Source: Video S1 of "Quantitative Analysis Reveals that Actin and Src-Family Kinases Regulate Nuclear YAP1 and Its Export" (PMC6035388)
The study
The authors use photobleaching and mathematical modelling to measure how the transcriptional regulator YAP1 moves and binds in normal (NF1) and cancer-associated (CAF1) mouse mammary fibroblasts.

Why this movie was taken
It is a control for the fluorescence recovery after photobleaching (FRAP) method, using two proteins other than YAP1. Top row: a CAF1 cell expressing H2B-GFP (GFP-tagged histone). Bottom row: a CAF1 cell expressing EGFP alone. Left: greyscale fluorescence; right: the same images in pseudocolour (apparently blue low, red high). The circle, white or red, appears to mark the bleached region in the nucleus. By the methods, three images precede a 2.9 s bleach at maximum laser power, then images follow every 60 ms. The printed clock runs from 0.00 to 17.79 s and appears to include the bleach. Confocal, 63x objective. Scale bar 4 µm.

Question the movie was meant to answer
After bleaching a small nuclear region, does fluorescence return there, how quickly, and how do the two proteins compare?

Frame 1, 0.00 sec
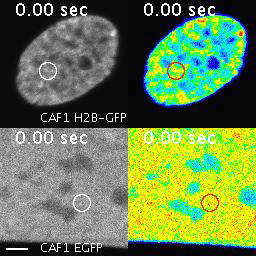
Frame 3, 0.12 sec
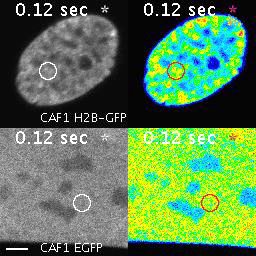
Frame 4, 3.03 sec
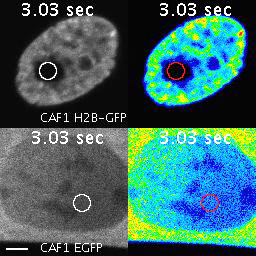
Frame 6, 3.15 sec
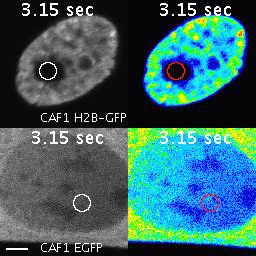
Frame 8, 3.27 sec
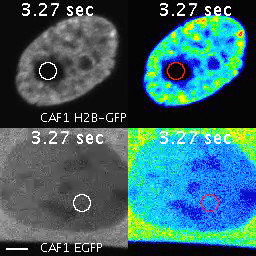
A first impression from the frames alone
H2B-GFP appears to step down across the whole nucleus during the spot bleach, beyond the visible halo. Seen: between 0.12 s and 3.03 s the pseudocolour shifts to a lower level over most of the nucleus, not only in the circle and halo. The kymograph shows a similar step in bands far from the circle, and the lower level then persists. Known: a bound histone cannot reach the beam in 2.9 s, but an unincorporated H2B-GFP pool could pass through it many times, as EGFP does in the lower row. Inference: the step may reveal a small, fast H2B pool that was bleached during the pulse. The circle would miss it, because the pool had already mixed by the first post-bleach image. The H2B control would then contain a hidden mobile fraction. Scattered bleaching light, a reversible GFP dark state, a laser step or a focus shift are strong alternatives, and the size of the step needs the raw data.

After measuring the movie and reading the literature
Spot bleaching slightly dims the whole H2B-GFP nucleus
In the one H2B-GFP nucleus filmed, bleaching a small spot also dimmed the far end by about 5-6%; stray bleaching light is the likeliest cause, but the movies cannot prove it or rule out a small mobile histone pool.

The decisive tests are missing. No fixed cell, unbleached neighbour, second H2B cell or raw data is available, and the best substitute, the unbleached compartment of YAP1 cells, came out mixed. The cause below is inferred.

What is seen: in 1 of 1 H2B-GFP nucleus, brightness more than 6 um from the bleached circle drops in one step, from 103.9 to 97.7 grey levels, and does not recover. At 10-15 um 0.950 of frame 3 remains, 95% interval 0.934-0.967. Normal scans change brightness by about 1%, and texture shows no defocus. The first reader's observation is therefore right. The profile is a steep halo, a near-plateau around 0.93, and a shallow rise to 0.957 at the far end.

What could cause it: a histone in chromatin cannot reach the beam, but light can reach the histone. The halo is stretched along the scan axis, an optical signature, and the loss still fades slightly with distance. Loss also appears in remote EGFP cytoplasm, by 2-7% depending on the reference frame, and in 9 of 11 YAP1 and 1 of 2 TEAD1-mCherry panels. But YAP1 diffuses, and Figures 2, 3 and 6 show its reporting-region drop largely follows mobility. In the compartment not bleached, only 2 of 6 YAP1 panels show a clear loss; one, S94A in CAF1, keeps 0.991 [0.968-1.018], less loss than H2B. TEAD1-mCherry reporting curves start near 0.97. So a universal 5% optical loss is not shown.

The hidden-pool idea is neither supported nor excluded. Against it, a nucleolus-like body loses the same fraction as its rim, and the circle shows only 3% residual signal and 1.25 +/- 0.7% EGFP-like recovery, although free EGFP lost just 38% under the bleach. For it, there is the plateau, one annulus with 7.5 +/- 2.6% apparent recovery, and a regression that cannot separate uniform from proportional loss.

The paper calls H2B-GFP stably bound and normalises for whole-field loss. Figure S2C, the H2B plot, could not be opened. The nearest known paper, PMC4169462, reports H2B-GFP profiles that do not return to one, through photoswitching, and a very small free H2B fraction. Photoswitching alone fits poorly here because H2B does not relax.

Verdict: a real step, most likely (about 65%) off-target optical loss; a fast pool as a contributor stays at about 15%.

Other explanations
FAST H2B-GFP POOL (reader's idea), about 18% as a main cause. FOR: near-plateau beyond 6 um; H2B loses more than some remote unbleached compartments; registered regression does not exclude a uniform loss: real slopes 0.934-0.969, synthetic uniform 0.968-0.982, synthetic proportional 0.908-0.921, SD 0.017-0.035. AGAINST: a nucleolus-like body loses 4.0-4.6 grey levels and its chromatin rim 10.2, the same fraction, whereas free protein entering at 0.69 of nucleoplasm predicts about 7; but this is one structure and same-distance discs vary with SD 3.2. Free EGFP lost only 38% in its nucleus, so an EGFP-like pool losing 6% should leave several per cent unbleached; the circle holds 3%, with EGFP-shaped recovery of 1.25 +/- 0.7%. That test is weakened by clipping, and annuli disagree: 0.9 +/- 1.8% at 10.5-13 px, but 7.5 +/- 2.6% at 13-16 px, which by itself would favour a pool (steep edge, drift-sensitive).
PHOTOSWITCHING alone, under 10%: EGFP shows a fast loss over the first scans and partial return after the pause (cytoplasm >60 px: 142.7, 135.2, 132.0 | 131.6, 126.3, 124.9). Against: H2B has no such relaxation, and a long unscanned pause should brighten, not dim, the first image (inference).
LASER DROP: a common step of 5% is contradicted for 514/594-type lines by the panels near 1 (line assignment inferred); for the GFP line only EGFP tests it, and it is ambiguous. It would not give the gradient.
FOCUS SHIFT: disfavoured. ACQUISITION BLEACHING: too small.

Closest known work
PMC4169462 (2014; opened), nearest known. SAME: H2B-GFP bleach profiles that do not return to one at the edge of the bleach, attributed (with Mueller et al. 2012) to GFP photoswitching when image timing changes around the bleach; absent with H2B-Halo-TMR; the free H2B fraction is described as very small (H2B fast components 1.6 +/- 1.2% and 3.0 +/- 3.0% in the UV comparison). DIFFERS: there the interval was shortened; here a 2.9 s pulse intervenes and the loss persists, so the same mechanism is not shown.
PMC5440048 (opened): eGFP-H2B FRAP with a reference region; no analysis of a distant step.
PMC3318116 and PMC2275703: tried, not in the open collection. PMC3415426: seen in search only.
Left as new: only the size and profile of the remote loss in this one nucleus.

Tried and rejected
Mis-centred radial table: redone. EGFP background by percentile: invalid, redone. Pooled YAP1 value 0.956 +/- 0.011 in 7 panels: no longer used as evidence for optics, because one of eight panels (CAF1 5SA) had been dropped by the pixel mask, it was referred to frames 1-3, and YAP1 (reported 25-40 um2/s) can diffuse over 10 um in 2.9 s; replaced by checks. Unregistered regression: motion alone gave slope 0.93, so undecided; registered version also undecided. Scan-row leakage at 50-65 px: 0.935 vs 0.936, none; small at 35-50 px, 0.906 vs 0.932. Injected 3% and 6% recoveries were returned exactly, as a linear fit must, so they check the code, not its sensitivity.

